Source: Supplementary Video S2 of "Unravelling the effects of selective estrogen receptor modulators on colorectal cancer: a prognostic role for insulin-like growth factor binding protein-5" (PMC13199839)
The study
The authors use human colorectal cancer cell lines to test how estrogen, 27-hydroxycholesterol and the estrogen receptors ERβ and GPER1 affect proliferation and migration.

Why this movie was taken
It belongs to a wound healing assay comparing control HCT-116 colon cancer cells with cells transfected with siRNA against ERβ. Cells were seeded in silicone inserts, the insert was removed 24 h after transfection, and the gap was filmed by label-free digital holographic imaging (HoloMonitor). Videos S1 and S2 share one caption, covering control and knockdown cells in two independent experiments; which condition this single-panel file shows is not stated. There is no fluorescent marker. The view is a tilted 3D surface with a printed colour scale from -2.8 µm (green) through dark red and red to 18.3 µm (white). The paper describes green as areas without cells, red as regions of cell proliferation, and white as high cell density beyond the detection threshold. Scale bar 200 µm. The recording is described as 24 h; with 97 frames, this implies about 15 min per frame (inferred).

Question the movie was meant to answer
How do the cells and the cell-free area change over 24 h, and does lowering ERβ make a difference?

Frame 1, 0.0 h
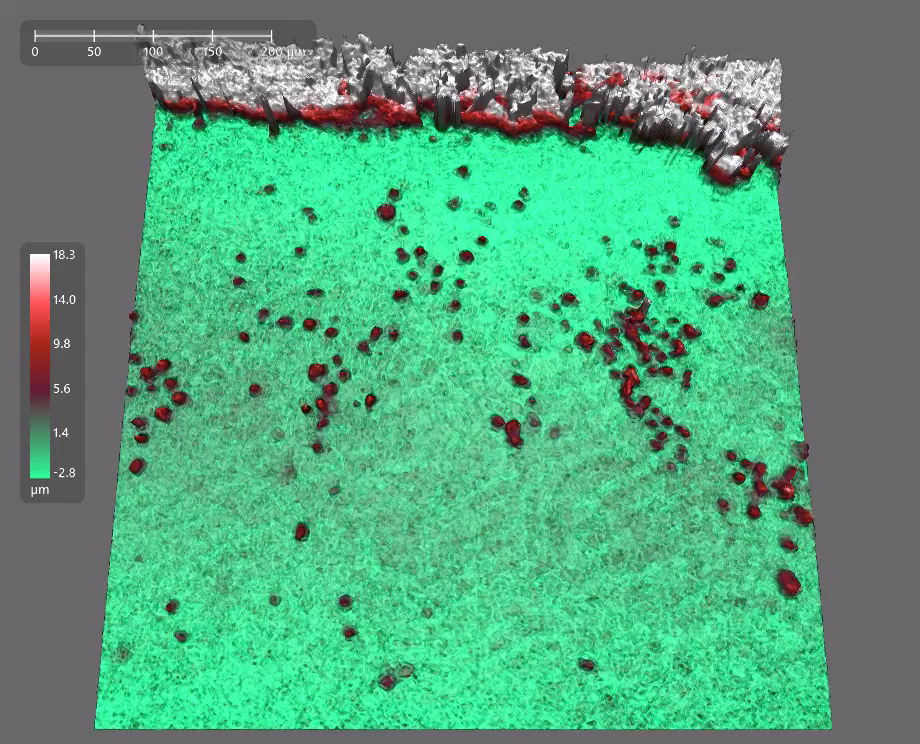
These are HCT-116 colon cancer cells, an epithelial line that grows in cohesive, often multilayered colonies. When a barrier is lifted, cells at the free margin normally lose contact inhibition on one side, push actin-rich lamellipodia onto the bare substrate and pull on followers through cell-cell junctions. Division behind the front adds cells, so gap closure combines migration and proliferation, and 24 h allows roughly one division cycle in this line. The experiment asks whether lowering ERβ, a nuclear estrogen receptor generally regarded as growth-restraining in colon epithelium, alters that balance. The file does not say whether these cells are control or knockdown.

At the start the cells are packed into a dense sheet with a fairly straight margin left by the insert, and only this one side of the gap is in view. The sheet interior exceeds the height range, so its jagged peaks are probably phase errors in crowded cells rather than true relief. A thinner band of cells, within the measurable range, lines much of the margin; no clear protrusions have formed yet. The gap is mostly bare, but holds many small, rounded bodies, single or clumped. They are probably loosely attached cells, with some dead cells or fragments; whether they spread, divide or drift away will distinguish these.

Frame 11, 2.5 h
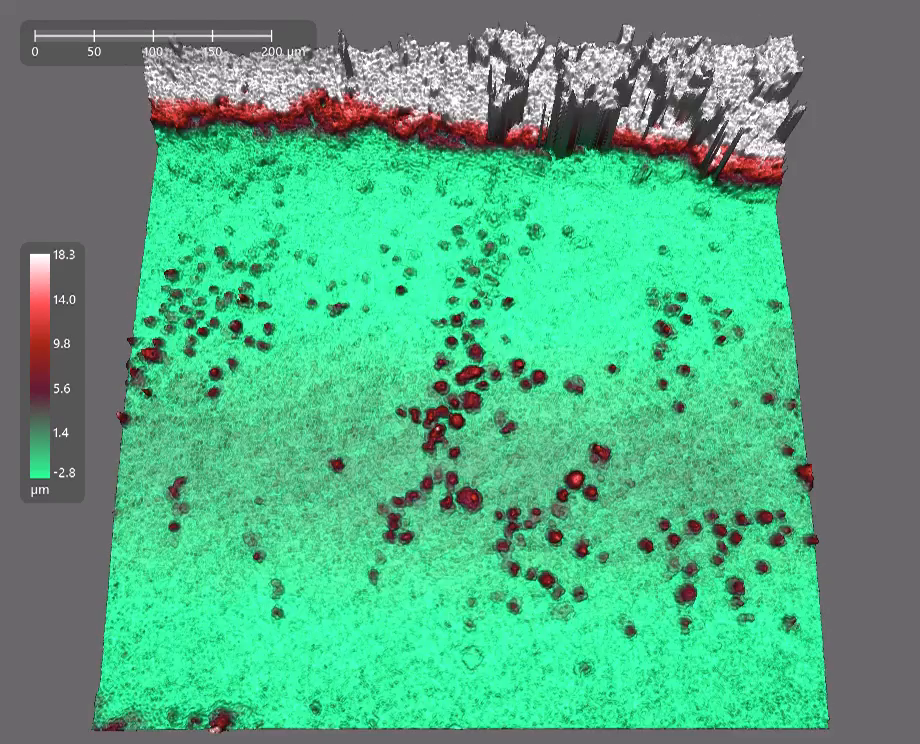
The sheet has begun to advance as a cohesive front. Its thick margin moves forward by roughly 20 µm and the small lobe that led at one end is nearly caught up, so the edge is smoother. The more important step is ahead of that margin. After the first hour or so a low, finely textured strip with thin, irregular outlines grows out from it, and by 2.5 h its edge lies about 30 µm beyond where it began. This is probably the true leading row, spreading flat on bare substrate by lamellipodia while junctions keep it joined to the crowded cells behind. These cells read close to the bare-substrate height, so texture shows them better than height does. No single cells visibly break away, and this is too early for division to explain much.

The rounded bodies in the gap behave differently. Whole groups shift by roughly 100 µm within the first half hour while the sheet stays put, much faster than epithelial crawling, and their local numbers rise and fall. They stay round, so most are probably unattached cells or debris carried by the medium, rather than loosely attached cells as suggested earlier. Their changing numbers therefore do not measure proliferation.

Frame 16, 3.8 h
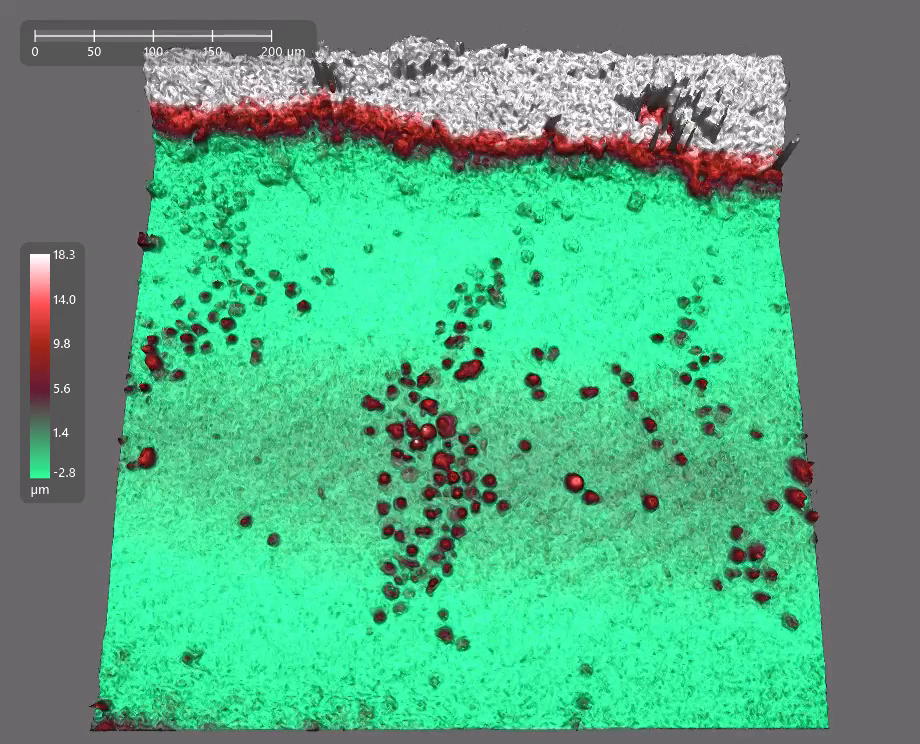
The front keeps moving, and faster than the thick margin suggests. That margin gains only about 10 µm, but the low, finely textured strip ahead of it advances by about 30 µm, and thin arcs outline its edge in places. The advance therefore comes mainly from flattened front-row cells extending lamellipodia, while the crowded cells behind follow more slowly; no cell has separated. The sheet's jagged peaks largely vanish within one frame and briefly return locally, supporting phase error rather than cell movement.

On the opposite side of the gap, a low textured patch enters at one corner at about 3.2 h and stays. It may be the first part of the other wound edge.

Among the rounded bodies, a group disappears between 2.8 and 3.0 h as a denser cluster assembles nearby, consistent with medium flow rather than division. To refine the last note, a few are anchored: one tall round body, its small companion and an elongated body hold position while others drift past. They are probably attached cells or clumps, but none has visibly spread or divided.

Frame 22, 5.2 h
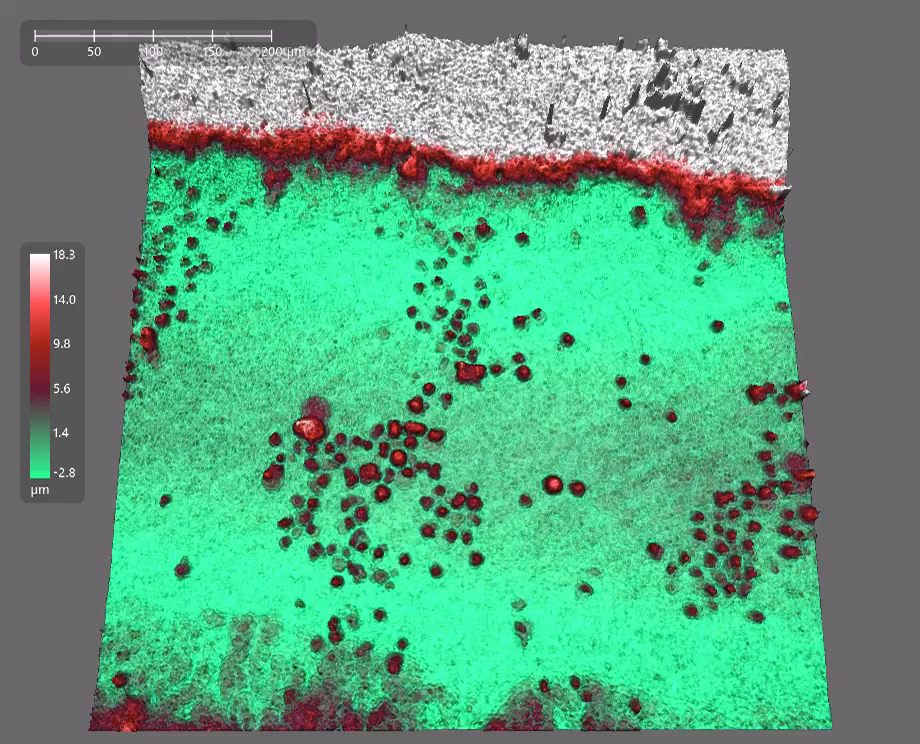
Two living fronts are now closing the gap. On the near side the low, finely textured strip gains about another 30 µm along its length, while the thick margin behind it moves up by roughly 20 µm and roughens. Near one end its lobe carries a low, patchy fringe, probably leader cells flattening on extended lamellipodia while junctions hold them to followers.

On the opposite side, low textured patches that began at one corner broaden to cover most of that edge by 5.2 h, reaching farthest into the gap at the end where they started. Their height flickers with the phase background, but their textured edge moves inward step by step, as a spreading cell front would. This is probably the other wound margin, previously outside the view, with its cells crawling inward.

Rounded bodies still regroup between frames, and a tall clump appears abruptly, consistent with flow rather than division. One correction: the tall round body shifts by about 25 µm at 5.0 h and partly returns, so it is loosely tethered at most, whereas the elongated body still holds its place.

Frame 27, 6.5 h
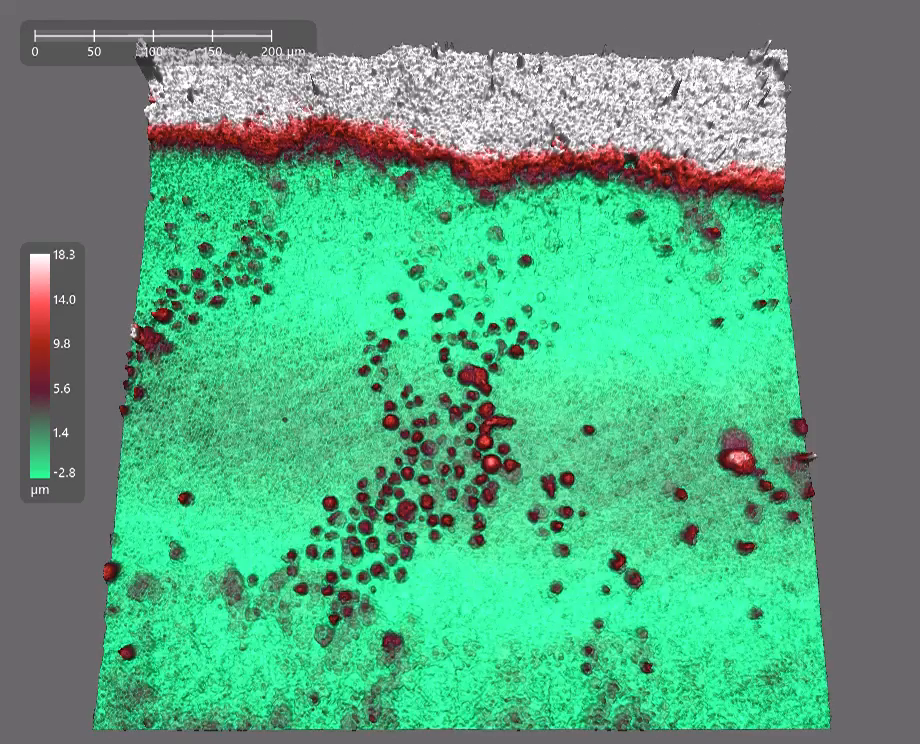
Both fronts keep advancing, although the thick margin of the sheet has stopped. Ahead of that margin the low, finely textured cells gain roughly another 15-20 µm. The margin itself now marks a change in measured height within one continuous layer rather than the wound edge: the wound edge lies tens of µm farther on. The patchy fringe on the lobe near one end fades over about an hour as its height sinks into the background, while the fine texture there remains, so the leader cells have probably not retracted.

The opposing front also gains, by about 25 µm in the last hour. Its darker patches fade, but the texture and its inner edge continue inward, farthest at the end where it first appeared. Only the height reading falls, probably through a shifting phase background. The bare strip between the fronts is about 290 µm wide at 6.5 h.

The elongated body remains anchored but does not spread. The tall round body holds until about 6.2 h, then appears to shift by tens of µm. A large clump wanders, then probably jumps about 200 µm in one frame, confirming flow.

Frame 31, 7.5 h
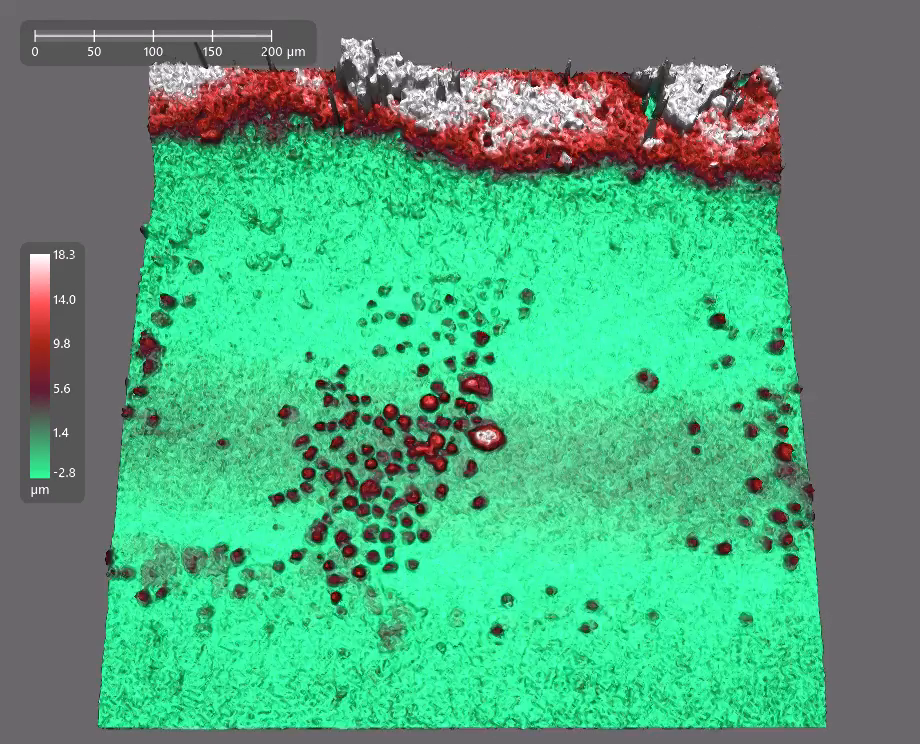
The bare strip narrows from both sides, from about 290 to 245 µm in an hour. The near front of low, finely textured cells advances about 20-25 µm and the opposing front about 25 µm, a usual speed for collective epithelial crawling. Both move as connected edges without isolated scouts, as expected if junctions hold front-row cells to their followers.

The thick margin behind the near front holds its place from 6.5 to 7.2 h, then appears about 10 µm back along parts at 7.5 h, when much of the crowded interior suddenly falls within the measurable range. A whole layer is unlikely to thin within 15 min, so this is probably phase error and shows neither flattening nor retraction.

Along the opposing edge, low patches persist from about 7.0 h. They sit right at the boundary between textured and smooth ground, so they are probably the flat bodies of its front-row cells.

In the gap, one loose group largely clears while the central cluster rearranges, and a tall clump, if it is one object, repeatedly jumps hundreds of µm between frames, again consistent with flow. The elongated body keeps its place, so it is probably attached, yet it does not spread.

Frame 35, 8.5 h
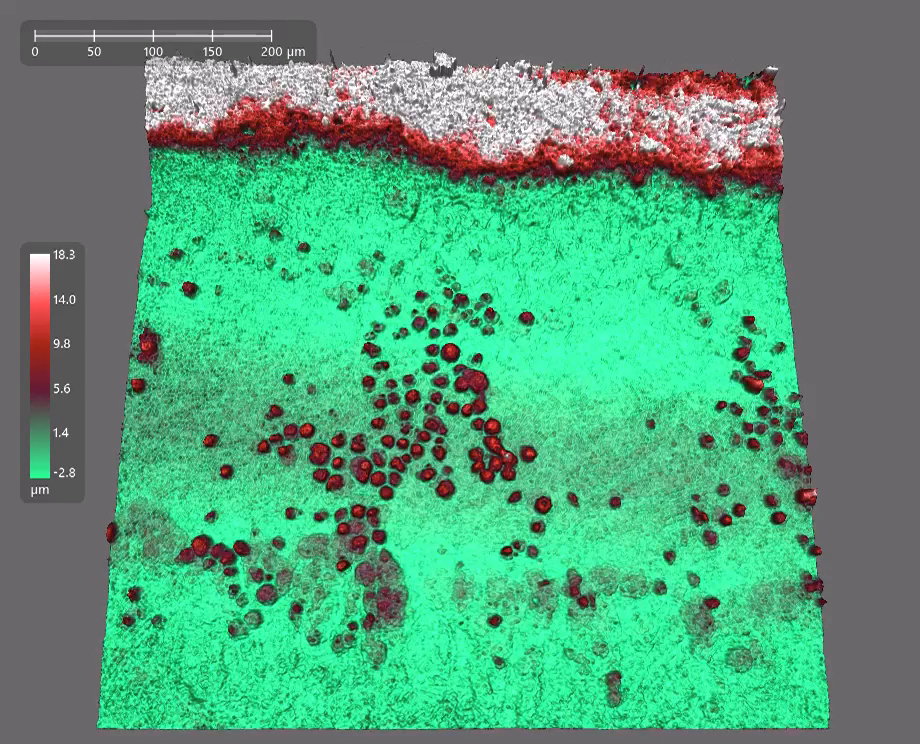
Both fronts keep closing the gap, each by roughly 25 µm, leaving a bare strip about 200 µm wide. Behind the near edge, fine worm-like outlines now fill the low layer back to the thick margin, the texture of crowded flat cells. That margin regains the roughly 10 µm apparently lost at 7.5 h, and the interior exceeds the measurable range again within 15 min, so the brief thinning was phase error; it is not where the cells are moving.

The opposing front becomes easier to see. Low patches broaden along its edge into a broken band, and one becomes taller and better defined, mainly after 8.0 h. These are probably front-row cells reaching out with flat lamellae. The area behind them reads near the bare height but carries the same fine texture as the near layer, so it is probably a dense cell layer rather than empty ground.

The drifting bodies split, gather into a narrow column, then fan out within 45 min, too fast for crawling. The elongated body stays put and now looks lower and broader, perhaps from early spreading or a neighbour pressed against it.

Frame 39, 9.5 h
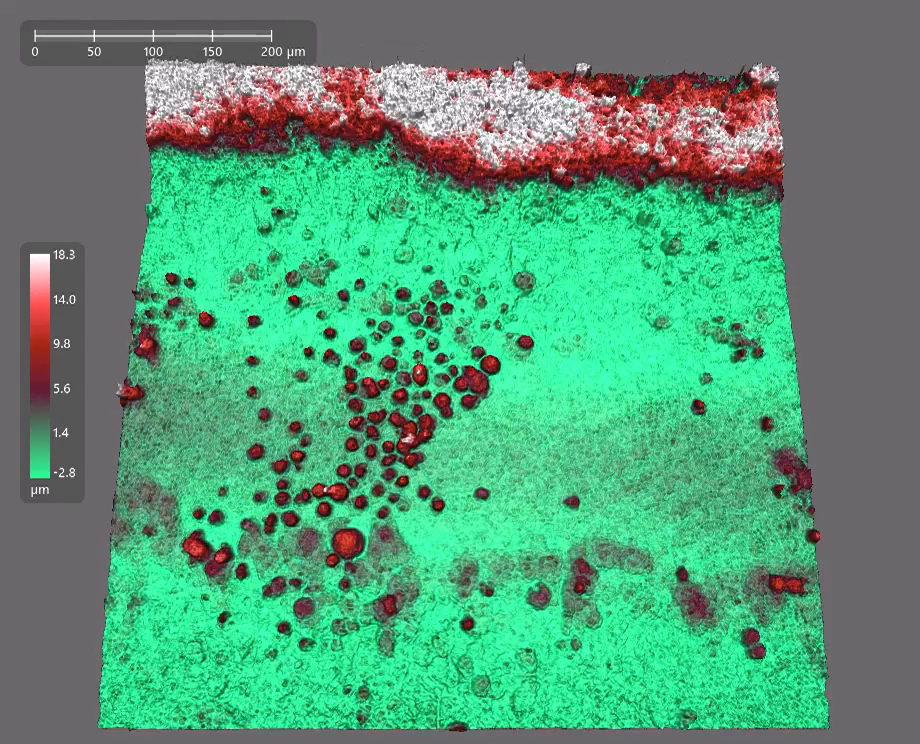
The gap keeps narrowing from both sides. The low band at the opposing edge shifts inward by roughly 20 µm in small, consistent steps, and its separate patches move together. The elongated attached body holds its place throughout, so the view has not shifted. This coordinated crawl at epithelial speed suggests flattened, junction-linked cells extending lamellipodia at the head of the denser textured layer behind them.

On the near side the edge of the low textured layer also gains, by roughly 20 µm, while drifting bodies collecting over it hide parts of the boundary. The thick margin farther back changes by less than about 10 µm, close to its frame-to-frame variation. More of its interior falls within range from 9.2 h, but earlier reversals make true thinning doubtful.

Drifting bodies keep regrouping, and a large round one appears abruptly at 9.5 h, so their numbers still do not report division. The attached body has not spread further, weakening that suggestion.

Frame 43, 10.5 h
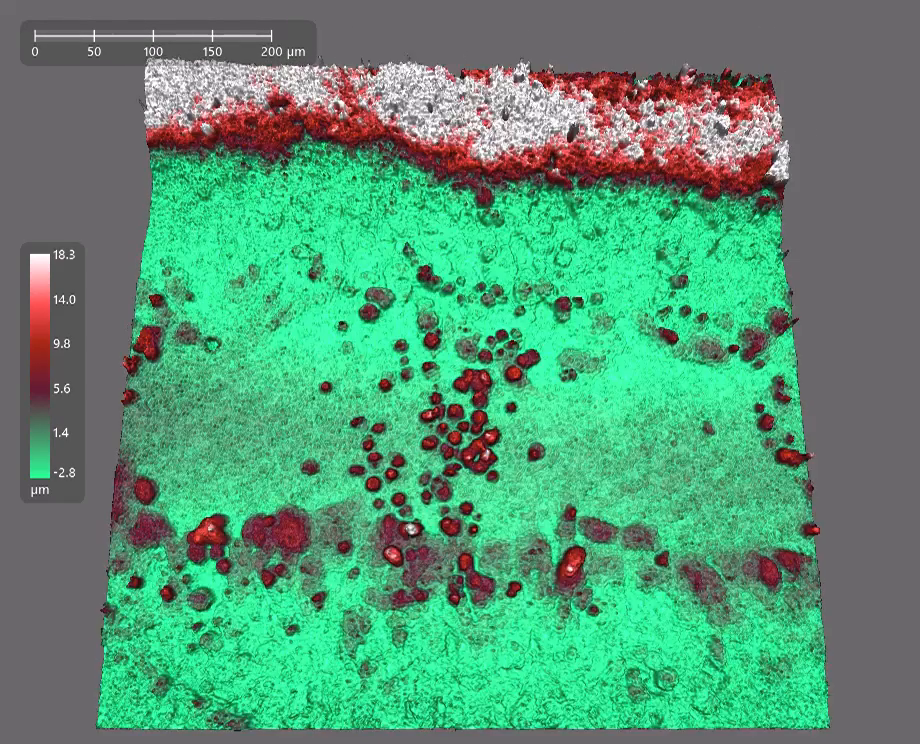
The opposing band keeps closing the gap as a living epithelial front. It moves another 15 µm or so inward in an hour, with neighbouring patches advancing together, while the elongated attached body holds its place. Parts of the band also become taller and more solid, to about 5 µm, and a thin, wedge-shaped region persists beside the thickest patch from 10.0 h. This is what flat cells with broad lamellae and thicker bodies behind them would look like. However, rounded bodies crowd over that patch at 10.0 h and largely clear by 10.2 h, so some thickening could be material settling there.

Flat, oval patches also appear along the near front by 10.2 h, at the boundary between its textured layer and the smooth strip. They are probably its own front-row cells becoming measurable. The near edge gains only about 10 µm, within the uncertainty, and the strip between the fronts is about 165 µm wide.

The drifting bodies sweep out into a diagonal trail, then regroup into a column, so flow still governs their numbers. The attached body still does not spread.

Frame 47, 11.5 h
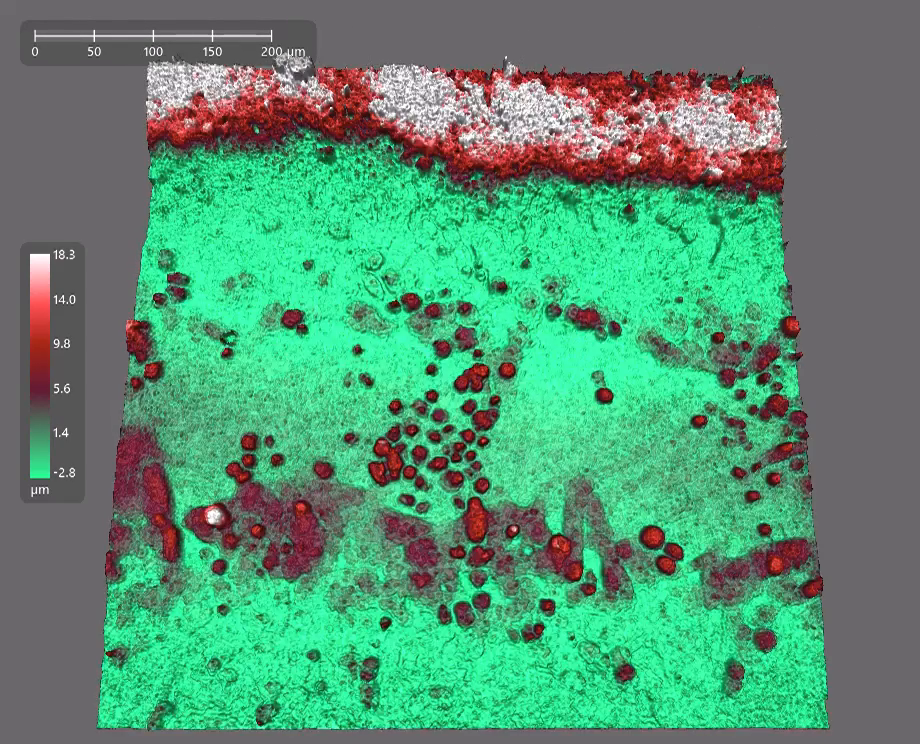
The opposing cells are now advancing unevenly, with some pushing out broad lamellae while neighbours lag. The patch at one end gains about 25 µm or more and thickens. Near a tall elongated body within the band, a narrow, finger-like extension appears by 10.8 h and lengthens by about 20 µm, keeping its base. The thin wedge persists and gains perhaps 10-15 µm, while the central stretch barely moves. This resembles leader cells pulling followers through junctions, though settling bodies still contribute some thickness.

On the near side, flat patches persist in a broken row from about 11.0 h and lie where the textured layer meets the smooth strip. They are therefore probably front-row cells of the near front rather than isolated cells in mid-gap. This edge moves little in the hour, so the strip narrows only slightly, to about 150 µm.

The long-anchored body in mid-gap becomes two-lobed by 11.5 h, which could be division or a drifting neighbour. A tall round body rides with the opposing band and shifts inward with it, so it is probably attached to the moving cells; it could be mitotic, but does not split.

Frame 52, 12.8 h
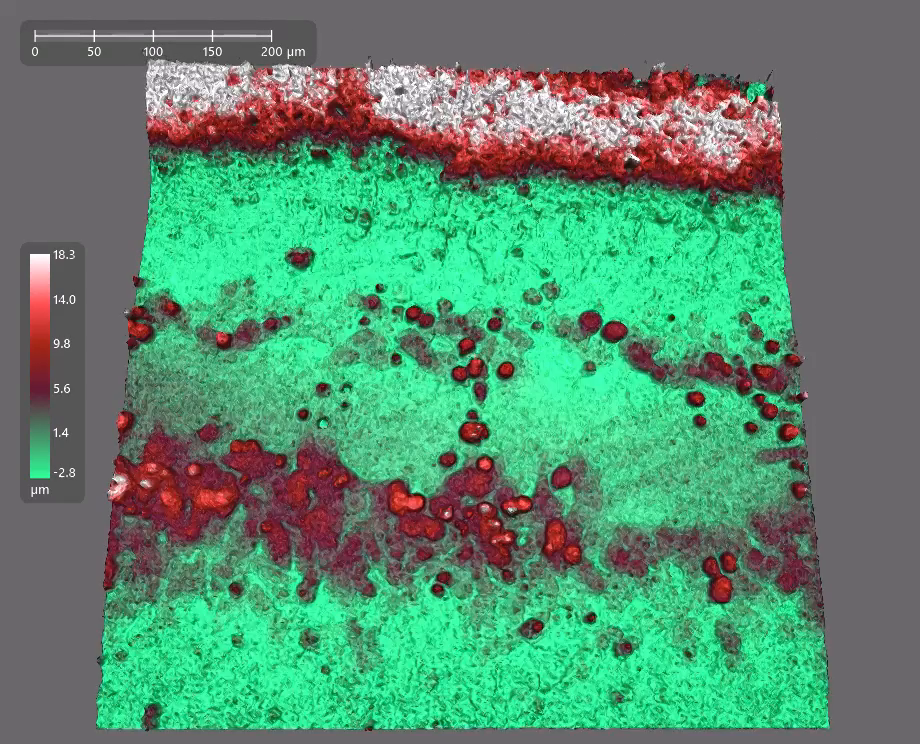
The opposing front has joined into an almost continuous epithelial band and is still narrowing the gap. Its patches merge step by step, thin seams resembling cell borders separate its thicker parts, and the broadest patch advances roughly 30-35 µm. The former finger is partly absorbed, and the lower cells at the far end link up. Followers have probably filled in between leaders while junctions bind them together.

The band also thickens, often to 8-10 µm. Division may contribute, but the drifting cluster in mid-gap largely disperses as rounded bodies collect over the band, so some height is probably settled material. The tall round body in it becomes lower and elongated by 12.8 h. That would fit a mitotic cell dividing or respreading, though neighbours merging with it could look similar; two daughters are not resolved.

The near front advances too, by roughly 20 µm. Its flat patches lengthen and link along the edge of the textured layer, so this side is also becoming a continuous leading row. The bare strip between the fronts is now about 110 µm wide.

